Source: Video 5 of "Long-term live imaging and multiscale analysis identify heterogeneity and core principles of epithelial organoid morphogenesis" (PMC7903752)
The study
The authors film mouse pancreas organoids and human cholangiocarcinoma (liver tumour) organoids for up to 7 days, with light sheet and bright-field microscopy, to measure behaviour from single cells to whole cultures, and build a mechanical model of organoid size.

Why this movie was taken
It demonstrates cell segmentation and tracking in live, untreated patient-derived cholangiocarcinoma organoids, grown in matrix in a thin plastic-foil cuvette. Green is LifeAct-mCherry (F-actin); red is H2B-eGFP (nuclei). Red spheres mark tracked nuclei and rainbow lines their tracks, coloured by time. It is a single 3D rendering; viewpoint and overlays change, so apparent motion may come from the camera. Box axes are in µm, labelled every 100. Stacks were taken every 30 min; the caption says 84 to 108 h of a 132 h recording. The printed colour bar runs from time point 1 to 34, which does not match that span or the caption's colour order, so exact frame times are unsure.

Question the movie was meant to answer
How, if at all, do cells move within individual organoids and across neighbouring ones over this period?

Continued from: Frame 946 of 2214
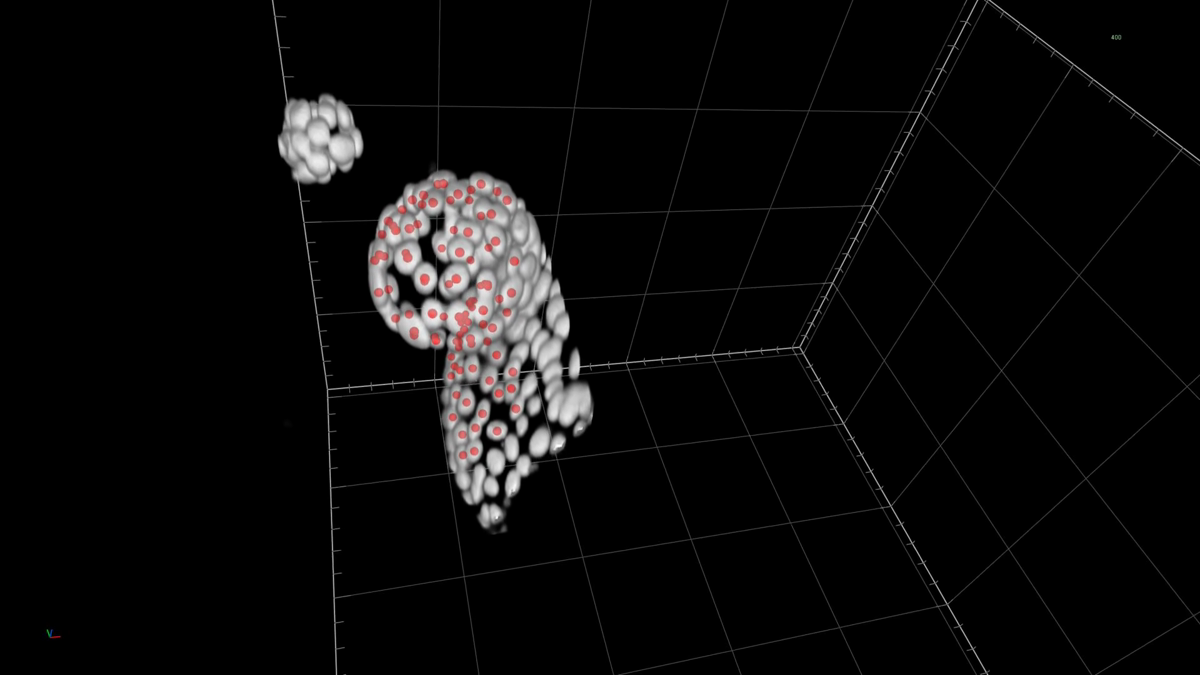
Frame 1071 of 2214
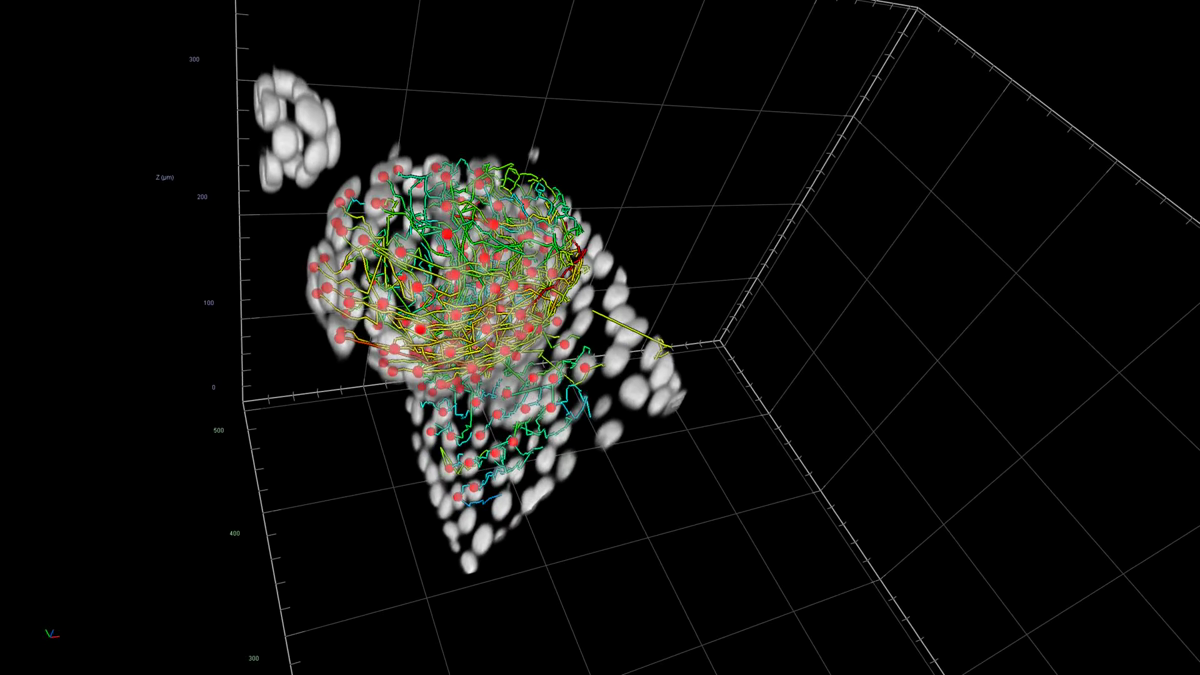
The rounded neighbour rotates as a cohesive epithelium, while cells in the adjoining wall of the large organoid mostly wander locally. As time resumes, the neighbour's H2B-eGFP tracks lengthen into long, roughly parallel arcs around its lower and middle shell, with shorter, more tangled paths near its upper part. That fits turning about an axis near this upper region, probably powered by coordinated cell traction on the matrix. The large wall gains shorter, crooked tracks without a shared direction, so the two epithelia are not moving as one despite their contact.

One straight track abruptly spans the space between the neighbour and the large wall. It is probably a linking error, as no nucleus is seen crossing.

The neighbour's outline widens more than its nuclei do, suggesting lumen inflation, though the changing view prevents measurement. The smallest, untracked organoid also rearranges around a larger gap, but its flat side is probably clipped.

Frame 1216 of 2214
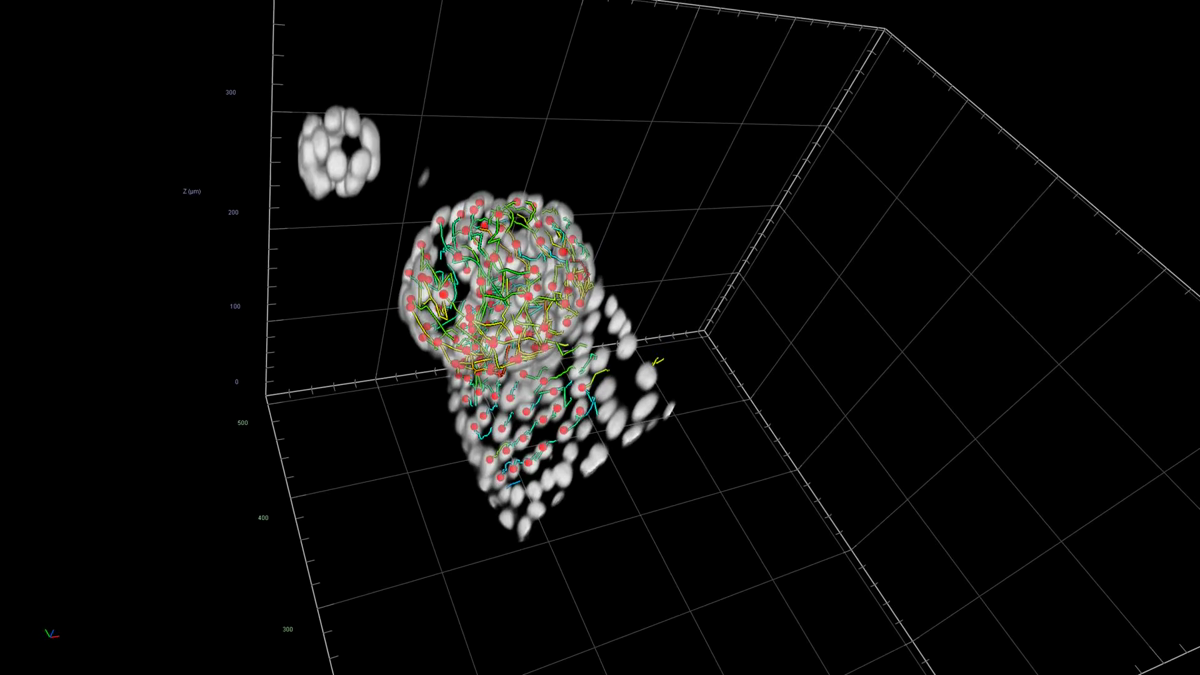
Followed back in time, the neighbour's history supports real inflation together with turning. The recording appears to advance briefly, then run backward: tracks lengthen, then retract, so the late shrinkage of this organoid is not collapse. Read forward, a compact shell of closely packed nuclei becomes one about a quarter to a third wider, even after allowing for the changing view, with larger gaps between its H2B-eGFP nuclei. Roughly doubled volume without matching crowding suggests lumen fluid secretion stretches the cells apart, perhaps with some division, though none is seen.

The long parallel arcs around the lower shell belong to the later times; earlier tracks are short and more mixed. Coordinated rotation may therefore build up gradually, although short histories also hide direction, and expansion contributes to the displacement.

Nuclei in the large organoid's wall keep their local paths throughout. The smallest organoid starts as a complete, rounded shell, confirming that its later flat side is clipped.

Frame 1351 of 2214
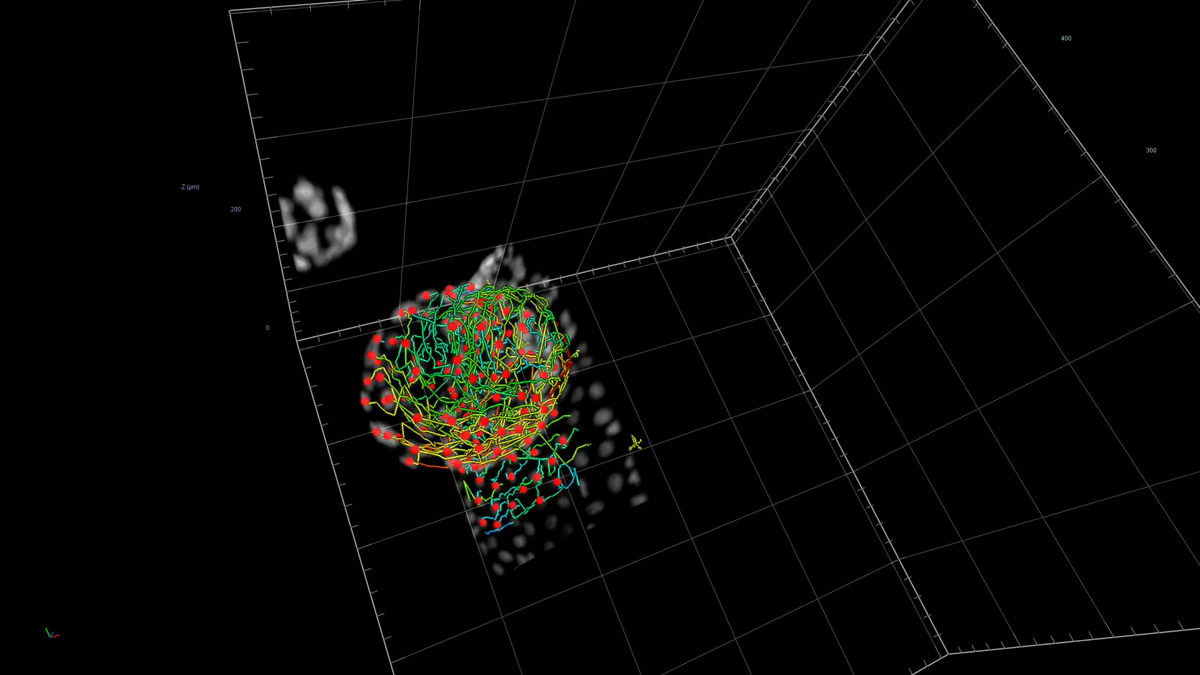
Replayed forward from its start, the neighbour again swells and turns, a repeat viewing rather than a second cycle of inflation. Its closely packed H2B-eGFP shell widens by roughly a third against a nearly unchanged reference box, and gaps open between nuclei, though the view shifts late. As before, lumen filling probably stretches the epithelium.

The tracks now resolve how its cells travel. Those around the lower shell build long, curved, roughly parallel paths, while those near the upper part stay shorter and looping. A sheet turning about an upper axis would do this, since cells farther from the axis travel farther, so neighbours probably stay largely together. Crossings seen in projection do not prove exchange.

Cells in the large wall still make short, crooked paths, and none clearly passes into the neighbour. Contact therefore has not visibly coupled their motion. The smallest organoid opens from a compact cluster to a ring while barely widening, suggesting nuclear rearrangement more than growth. The late fading of all nuclei is a display change, not reporter loss.

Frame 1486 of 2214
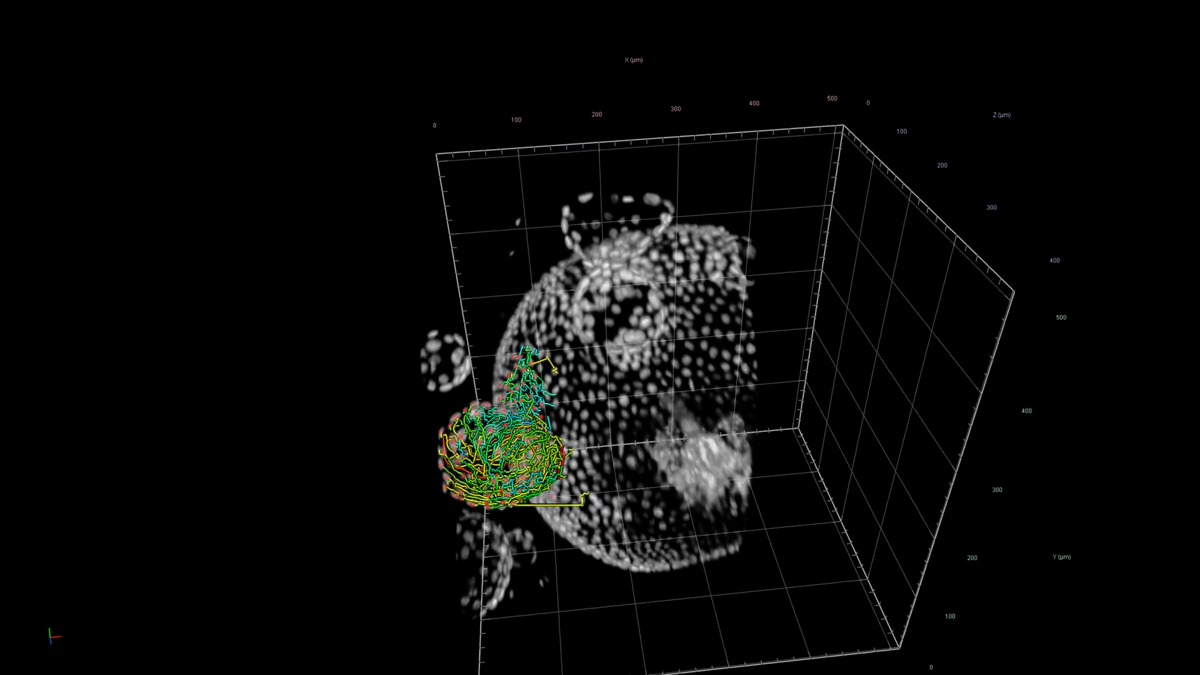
The neighbour goes on rotating until the recording reaches its end, at about frame 410 of this replay's thousand (near frame 1410), and its motion shows more clearly with the nuclei faded out. Along the lower shell, cell markers sweep on toward the same outer side and their arcs lengthen behind them. Neighbouring cells therefore travel in a shared direction, as expected of a sheet rotating as a unit, probably by traction on the matrix. Tracked cells in the large wall keep short, crooked paths, so they do not share this rotation. Long straight jumps leading off the shell still look like linking errors, not escaping cells. Afterwards time is held and only the turning, shrinking view changes, so no further growth can be read.

When H2B-eGFP returns, it places this compact rotating organoid against one flank of a much larger epithelium, whose wall is mostly a single layer of separated nuclei. The large wall also overlies or contacts another hollow organoid. A crowded patch of nuclei may be the septum, a fold or a cell mass, seen through the wall. Tracking covers only a small strip of the large organoid, so its overall motion remains untested.

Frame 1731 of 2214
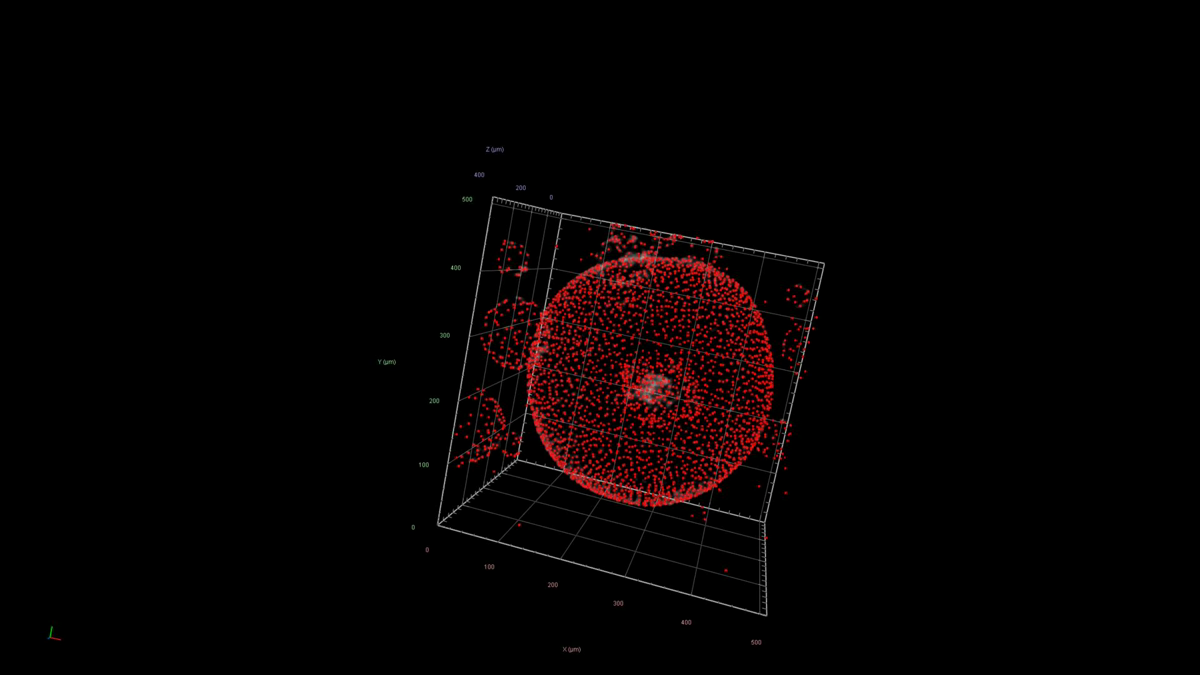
The large organoid is revealed as a nearly complete, rounded epithelium, with no growth or migration that can be separated from the turning view and the restored, previously cropped volume. Its H2B-eGFP nuclei form one fairly evenly spaced layer of probably well over a thousand cells around a mostly empty lumen. By the box scale it spans perhaps 350 to 400 µm, more than my first estimate of 300 µm. Such even spacing suggests that lumen pressure and junctional tension spread the load across the sheet.

The crowded patch stays dense and blurred while nuclei elsewhere separate cleanly. It could be the septum or a fold seen face-on, or shed, dying cells collected in the lumen; this view cannot decide.

Markers now sit on nuclei throughout the large wall and its hollow neighbours, which keep their arrangement, so time is probably held. Tracking can now extend beyond the earlier strip and test whether the large shell also rotates.

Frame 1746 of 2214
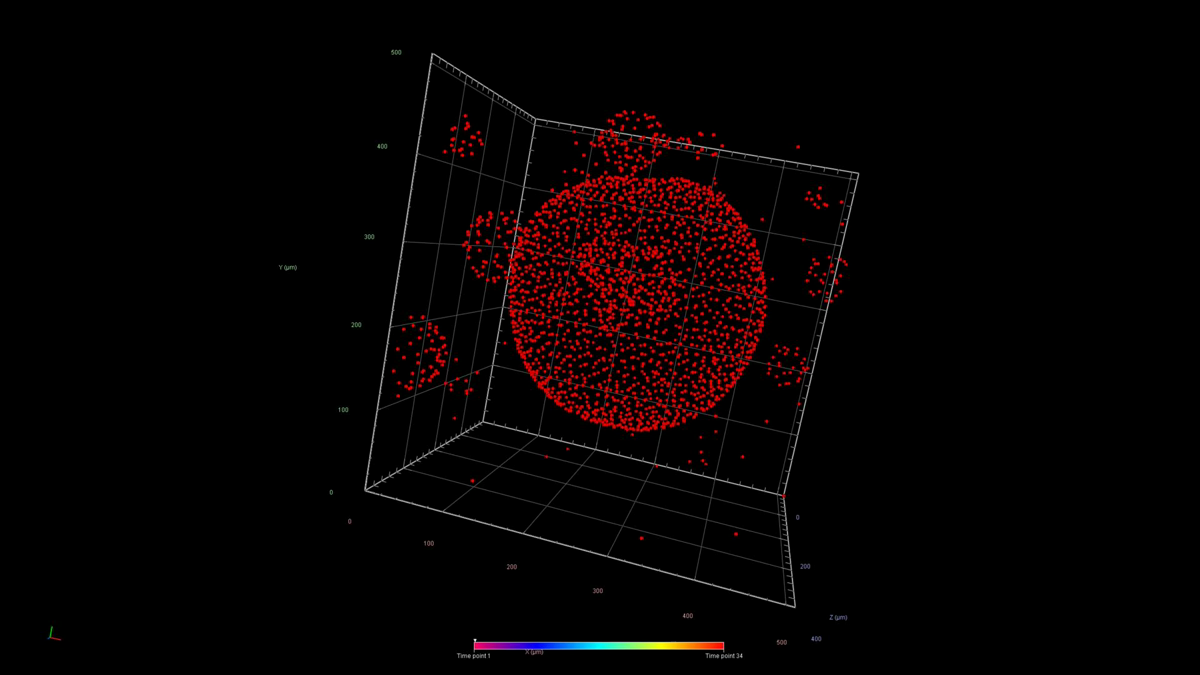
The large organoid probably appears here at the start of its tracked history, as a smaller epithelium with fewer cells. H2B-eGFP fades, leaving only markers, and then the view jumps abruptly with the time pointer at time point 1, so the difference is a reset to earlier cells, not shrinkage or cell loss. Against the box, the shell looks roughly 15–20% narrower and visibly fewer markers cover it, although the changed perspective makes both estimates rough. If the previous view was a late time point, this organoid grew by adding cells as its lumen filled, probably through division keeping pace with the widening wall; better detection later could exaggerate the gain. My 350 to 400 µm estimate then belongs to that later stage.

The crowded patch is already present, with many separately marked nuclei. That favours a lasting septum, fold or cell mass over recently shed debris. No tracks have grown yet, so rotation of the large shell remains untested.

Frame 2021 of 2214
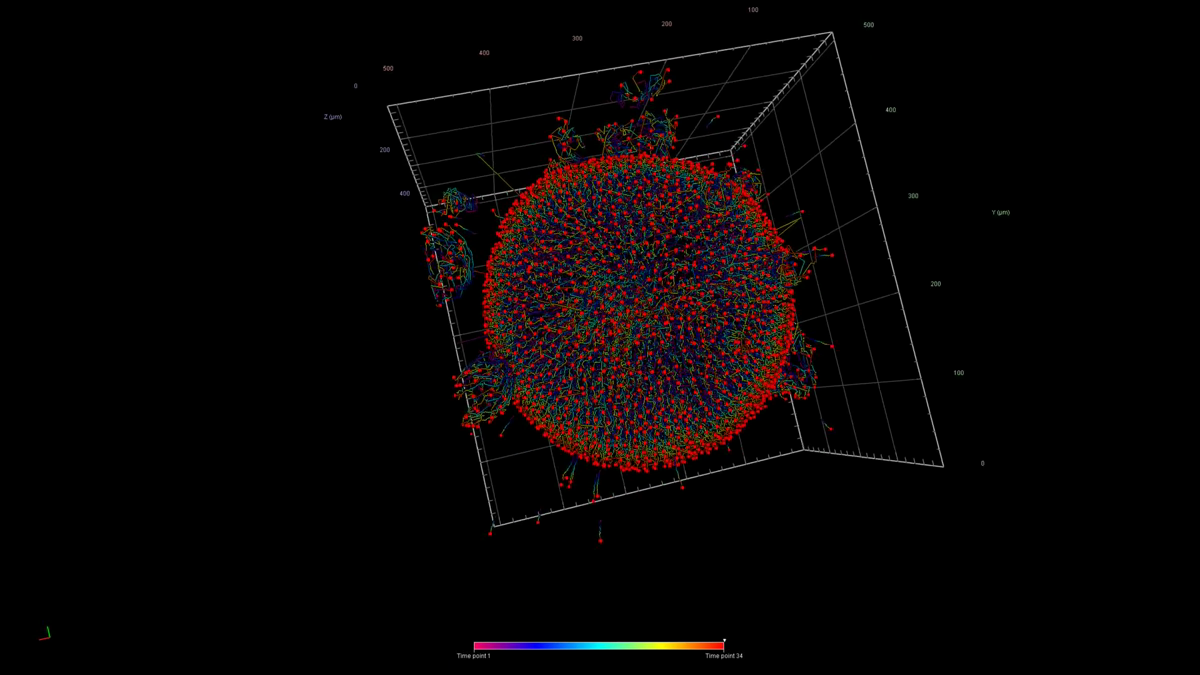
The large organoid inflates while its cells largely hold their places in the sheet. From the first to the last time point, its shell widens by about 20% against a fixed box, implying roughly 70–80% more volume. Widening seems fastest in the first third, then slower but continuing. This directly supports the growth I inferred from the reset. Lumen secretion probably drives it; more wall markers suggest division contributes, though none is resolved.

The wall's tracks mostly splay outward like spokes, and do so again once the view turns with time held. Expansion would do this; whole-shell rotation should leave a common swirl. The short paths I called local wandering therefore partly record inflation. By contrast, the rounded neighbour draws a clear vortex of arcs, so rotation is organoid-specific despite close contact.

Several isolated nuclei below and beside the large organoid also shift away from it, perhaps pushed through the matrix by its swelling, although active migration is possible. Straight long tracks remain likely linking errors.

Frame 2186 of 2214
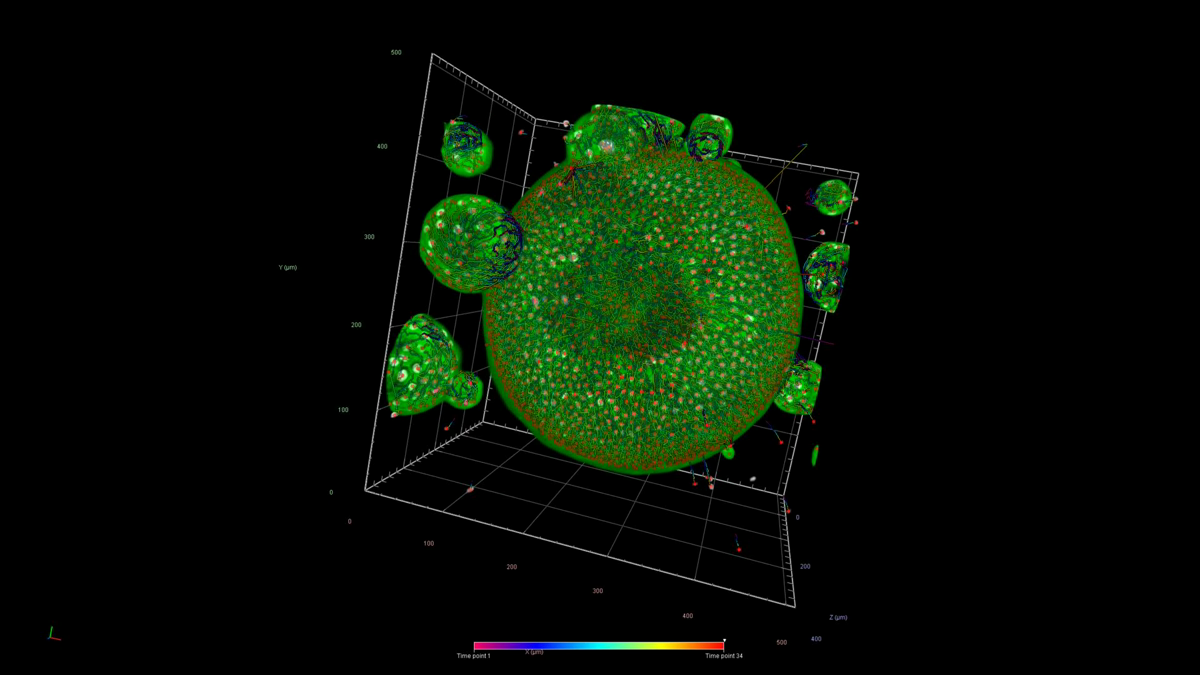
The epithelia themselves do not advance here: the final state is turned with time held, then H2B-eGFP and LifeAct return, placing the recorded motions back in tissue. From this third angle, the large shell's tracks still point outward toward its rim and tangle near the centre. Swelling explains this, because cells at the centre move mainly along the line of sight, leaving small local movements visible. I see no common swirl, so inflation without whole-shell rotation remains the best reading.

The rounded neighbour instead keeps concentric arcs that end in nuclei around its shell, consistent with a cohesive sheet turning by traction on the matrix. Its F-actin outline stays smooth and distinct from the large wall, so despite apparent closeness, fusion or cell exchange is not evident. Two bodies beside it look joined, but they may only touch.

F-actin covers the large wall continuously, with nuclei spaced across it, showing that growth preserved the sheet; the dim central disc is probably truncated or weak signal, not a breach. Many isolated nuclei still lack visible F-actin, so their active migration remains unproven.

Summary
Each organoid is a closed tumour epithelium, mostly one cell thick, around a fluid-filled lumen. Digital cuts (frames 141–351) show an F-actin-rich wall and an internal septum in the largest organoid; H2B-eGFP (from frame 531) shows its nuclei as a spaced shell. Lumen secretion probably supplies pressure, cortical actomyosin and junctions bear the tension, and traction on the matrix probably drives cell movement.

The same stretch of 34 time points is played several times. With view and cut fixed (about frames 153–300), the largest organoid widens by 20–25% while its septum thins from a column to a thread. The recording then rewinds (about frames 565–717), plays forward and back (about 957–1261), replays (1261–1410), and runs once more with all cells tracked (1746–1900). A neighbour about 100 µm wide turns as a sheet and widens by roughly a quarter to a third; the largest organoid again widens by about 20% while its cells hold their places. Other apparent motion is camera or cropping. Walls stayed continuous, and no rupture, fusion or clear division was seen. The 34 time points at 30 min imply about 16.5 h, against the caption's 84–108 h, so exact times are uncertain.

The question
The movie answers this partly. Within organoids, cells do move, but in different patterns. The neighbour's cells follow long, roughly parallel arcs, as in collective rotation (frames 1071, 1351, 1486), turning by about 50° in the plane of view. The large organoid's tracks mainly splay outward, as expected from inflation (frames 2021, 2186), with only 1–2° of common turning by the same measure. Touching or closely apposed organoids therefore do not share one motion, and no cell clearly crosses between them; long straight tracks look like linking errors. Dense overlapping tracks and projection prevent measurement of neighbour exchange, and slow rotation of the large shell about another axis cannot be excluded. One culture cannot show how common either pattern is.

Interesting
1. Rotation is organoid-specific. Rotation is known in other spherical epithelia (PMC10039078). Small size, strong curvature or local matrix contact might favour it, while a large, stretched shell resists it. I am fairly confident of the contrast, but not of its cause. Fit rigid rotation plus expansion to tracks from many organoids, then inhibit Rac, myosin or integrins.

2. The septum is drawn out as the lumen inflates. The study's Video 4, which appears to show the same organoid from the other side, has F-actin strands running to a ring of densely packed nuclei, and one strand disappears. The crowded patch here is probably that ring. Thinning is clear; a fusion origin and mechanical rupture are guesses. Image from earlier, mix differently labelled organoids, cut the septum by laser, and stain for apical, basement-membrane and death markers.

3. Isolated nuclei without visible F-actin shift away from the swelling organoid. They may be pushed through deforming matrix, or be migrating or dying cells. The shift is moderately certain, its cause unknown. Embed beads to map matrix displacement, add a death dye, and block swelling with a CFTR inhibitor.

4. The large wall carries perhaps half again as many tracked nuclei at the end as at the start, about matching its gain in area, so division may keep pace with stretch. The count is rough and better detection could inflate it. Follow lineages with a mitotic marker.

